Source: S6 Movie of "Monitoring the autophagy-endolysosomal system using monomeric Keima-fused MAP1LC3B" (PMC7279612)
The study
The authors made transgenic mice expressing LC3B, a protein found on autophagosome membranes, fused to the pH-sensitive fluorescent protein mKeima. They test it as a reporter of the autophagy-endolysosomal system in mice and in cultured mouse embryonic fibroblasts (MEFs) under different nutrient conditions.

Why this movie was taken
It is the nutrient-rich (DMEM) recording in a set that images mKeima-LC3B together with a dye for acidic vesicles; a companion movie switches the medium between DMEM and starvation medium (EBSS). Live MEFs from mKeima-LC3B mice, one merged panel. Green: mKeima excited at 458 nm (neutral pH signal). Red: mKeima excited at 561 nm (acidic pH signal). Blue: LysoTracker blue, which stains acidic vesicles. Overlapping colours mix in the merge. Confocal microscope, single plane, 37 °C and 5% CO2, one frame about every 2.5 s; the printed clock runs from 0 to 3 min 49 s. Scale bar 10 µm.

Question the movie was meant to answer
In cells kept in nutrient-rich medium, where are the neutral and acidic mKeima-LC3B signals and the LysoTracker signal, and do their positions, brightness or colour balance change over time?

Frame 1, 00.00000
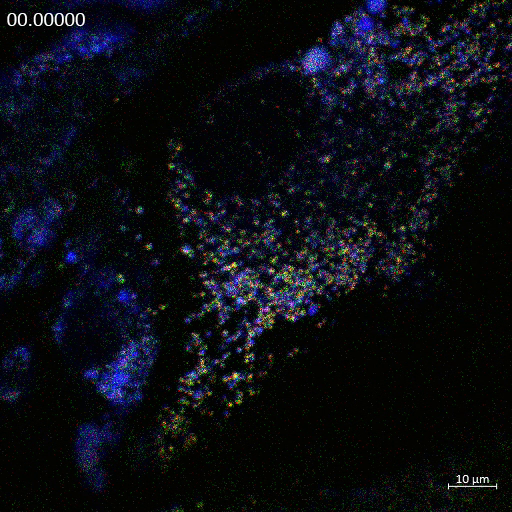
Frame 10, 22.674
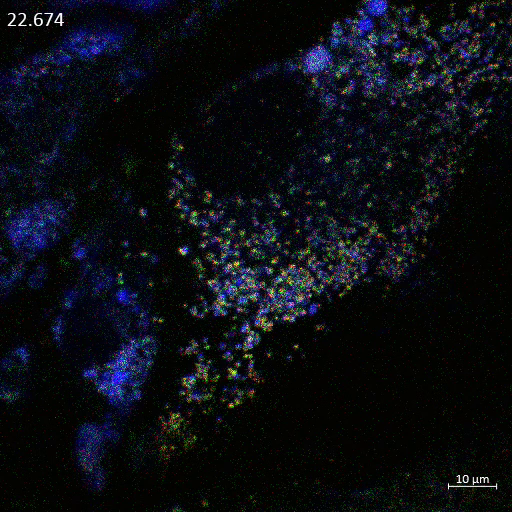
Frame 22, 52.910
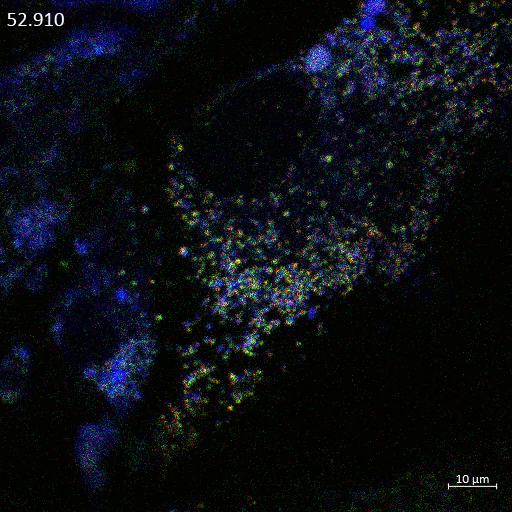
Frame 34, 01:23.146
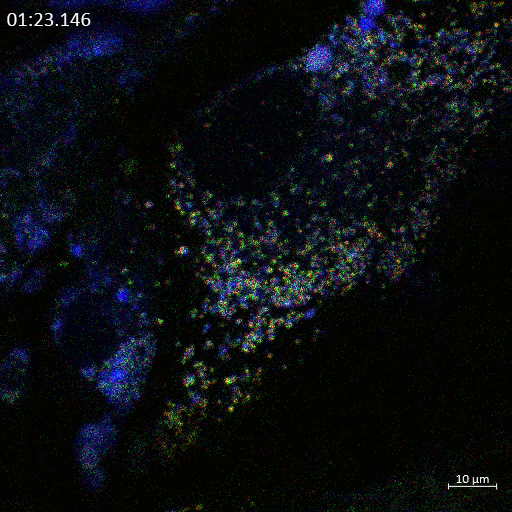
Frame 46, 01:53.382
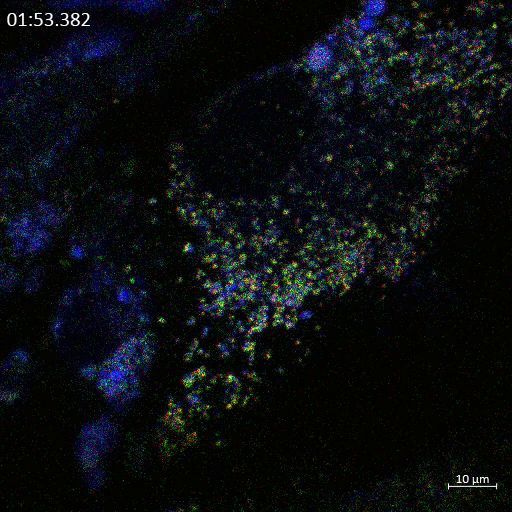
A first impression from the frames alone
Acidic reporter and LysoTracker fade together in rich medium while neutral LC3B signal holds. Seen: the cell body shifts gradually toward neutral signal. By the measurements in my notes, acidic mKeima falls by about a quarter, LysoTracker by about a third, and neutral signal hardly changes, with no step. Known: mKeima excitation depends on pH, and LysoTracker is a weak base that accumulates in acidic lumens. Inference: two chemically different acid reporters falling together could mean the vesicles are slowly losing acidity, perhaps because of the dye or the light. The alternative is that each fluorophore bleaches at its own rate. Neutral signal that holds does not exclude this, because the acidic form could bleach selectively or light could shift the protein between its excitation states. If acidity is lost, the nutrient-rich control is not a neutral baseline.

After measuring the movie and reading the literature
Acid signals fade in unstarved cells; cause unresolved
In one four-minute control recording of fed cells, an acid-form reporter signal and an acid-seeking dye both lose about a quarter of their brightness while the neutral reporter signal holds; fading of the labels is the likeliest cause, but a real loss of acid cannot be excluded.

What cannot be settled comes first. No movie here holds pH fixed at the same light dose, and the nearest test went against simple bleaching: in S7, with both labels and the same scale and frame interval, the Keima ratio is flat over the first 24 frames (down in 55 of 111 patches) and LysoTracker rises in 98 of 111. The cause of the fade in S6 is therefore unproven.

The fade itself is seen. Fed fibroblasts should be the still baseline for starvation, but in S6's main cell acid-state Keima falls by about a quarter and LysoTracker by 26-30%, while neutral Keima stays within about 4%. The ratio falls in 81 of 81 patches. Neutral fine contrast is steady, so lasting focus drift is unlikely; a brief all-channel dip at frames 67-70 corrects the first reader's 'no step'. This is one movie.

If dye in the lumen were removing acid, dye-rich vesicles should change most. Instead the loss is equal across dye levels (ratio to 0.76-0.80), and dye-rich patches lose slightly less (rho +0.30 and +0.43). The two readouts can also part: between S7's first and later DMEM periods the ratio falls in 111 of 111 patches while LysoTracker hardly moves on average, though medium exchange may have altered dye supply. LysoTracker-family dyes are known to bleach under strong light. These points make label fading the leading account, at about 45%.

Several results pull the other way. Puncta gain 5-7% in neutral signal as acid signal falls; the two losses share a time course and a weak patchwise link (rho 0.31). S7 in starvation medium loses both Keima states equally, so the selective red loss needed for S6 is not shown anywhere else. I withdraw my earlier use of LysoTracker fading in that stretch, because Keima faded more. Other cells in the S6 field drift too, which leaves room for a field-wide pH drift or relaxation after handling (about 25%), beside true vesicle acid loss (about 25%). Three dye-free DMEM movies do not decline, but they differ in scale and probably dose.

The paper cites S6 only for medium responses, calls the DMEM ratio unchanged for S8 and plots a near-flat dye-free control. No opened figure plots S6. The starvation effect roughly doubles the ratio in S7 and reverses on return to DMEM, so it is far larger than this drift and not threatened. The practical message is narrow: this one dye-loaded control is not flat, and slow, small changes should not be read from it without a bleaching control.

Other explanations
1. Slow loss of vesicle acidity from dye or light (first reader), about 25%. For: R down with puncta G slightly up; B/G and R/G curves alike; weak patch coupling; no decline in the three dye-free DMEM movies. Against: dye-rich patches lose less R/G; S7's first minute, with dye and 405 nm channel, shows none in 111 patches. A uniform pump failure would still fit the equal loss.

2. Field-wide alkalinisation of medium or cytosol, or relaxation after handling before recording, about 25%. For: other cells in the S6 field drift too; the ratio follows medium within seconds in S4 and S7; S7 dye-poor and dye-rich quartiles respond alike; it explains why S7's first minute is flat, if only S6 was freshly handled; S5 Fig's DMEM control dips early. Against: S1 after DMEM-to-DMEM exchange does not decline; S5 Fig's dip recovers; 5% CO2 was supplied. Untested: handling before S6.

3. Focus, bleed-through or compression as the whole cause, about 5%. Focus affects frames 67-70 but neutral fine contrast is steady; bleed-through is bounded by the neighbour cell. Video compression mixes colours locally and weakens all patch correlations.

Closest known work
Nearest: PMC7279612 (source; opened). Same probe and cells; reports a stable DMEM ratio without dye, and a slow ratio fall over about 6 min with chloroquine (Fig 9A). Left as new: only that one dye-loaded DMEM recording drifts; its cause is not established.

PMC7254985 (opened in passages): LysoTracker Red fully bleached and Green at 18% after 80 s at 100% laser power. Same: LysoTracker-family fading. Differs: not LysoTracker Blue, much harsher light, no Keima.

PMC11990504 (opened in passages): tKeima, with discussion of mKeima; pH response involves cis/trans chromophore change. Makes light-driven switching conceivable; does not show it.

PMC6936337 (opened in passages): mKeima ratio by FACS, asks for controls; no bleaching result.

PMC4341211 (opened in passages): claims more stable lysosomal probes; no measurement of this fade in the passages read.

PMC5987426 (abstract only): reversible bleaching of another protein; analogy only.

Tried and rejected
Focus drift as whole cause: rejected. Repeated frames, saturation: none that matter. Bleed-through: bounded. Raw patch correlation of R and B loss (0.84): rejected, R and G correlate at 0.97 through movement; partial value 0.22. Detrended frame-to-frame R-B coupling (0.44-0.53): not used, as residual focus and compression can create it. S7 EBSS LysoTracker fade as proof of independent loss: withdrawn after a check. A dye-rich, Keima-poor pixel class: in S6 the threshold took in 30,739 dim pixels, too broad to serve as a Keima-free control. Nucleus as neutral-pH bleaching standard: too dim and contaminated. Single-vesicle tracking: not attempted, puncta too crowded. Literature searches for mKeima bleaching or photoswitching: no direct measurement found.

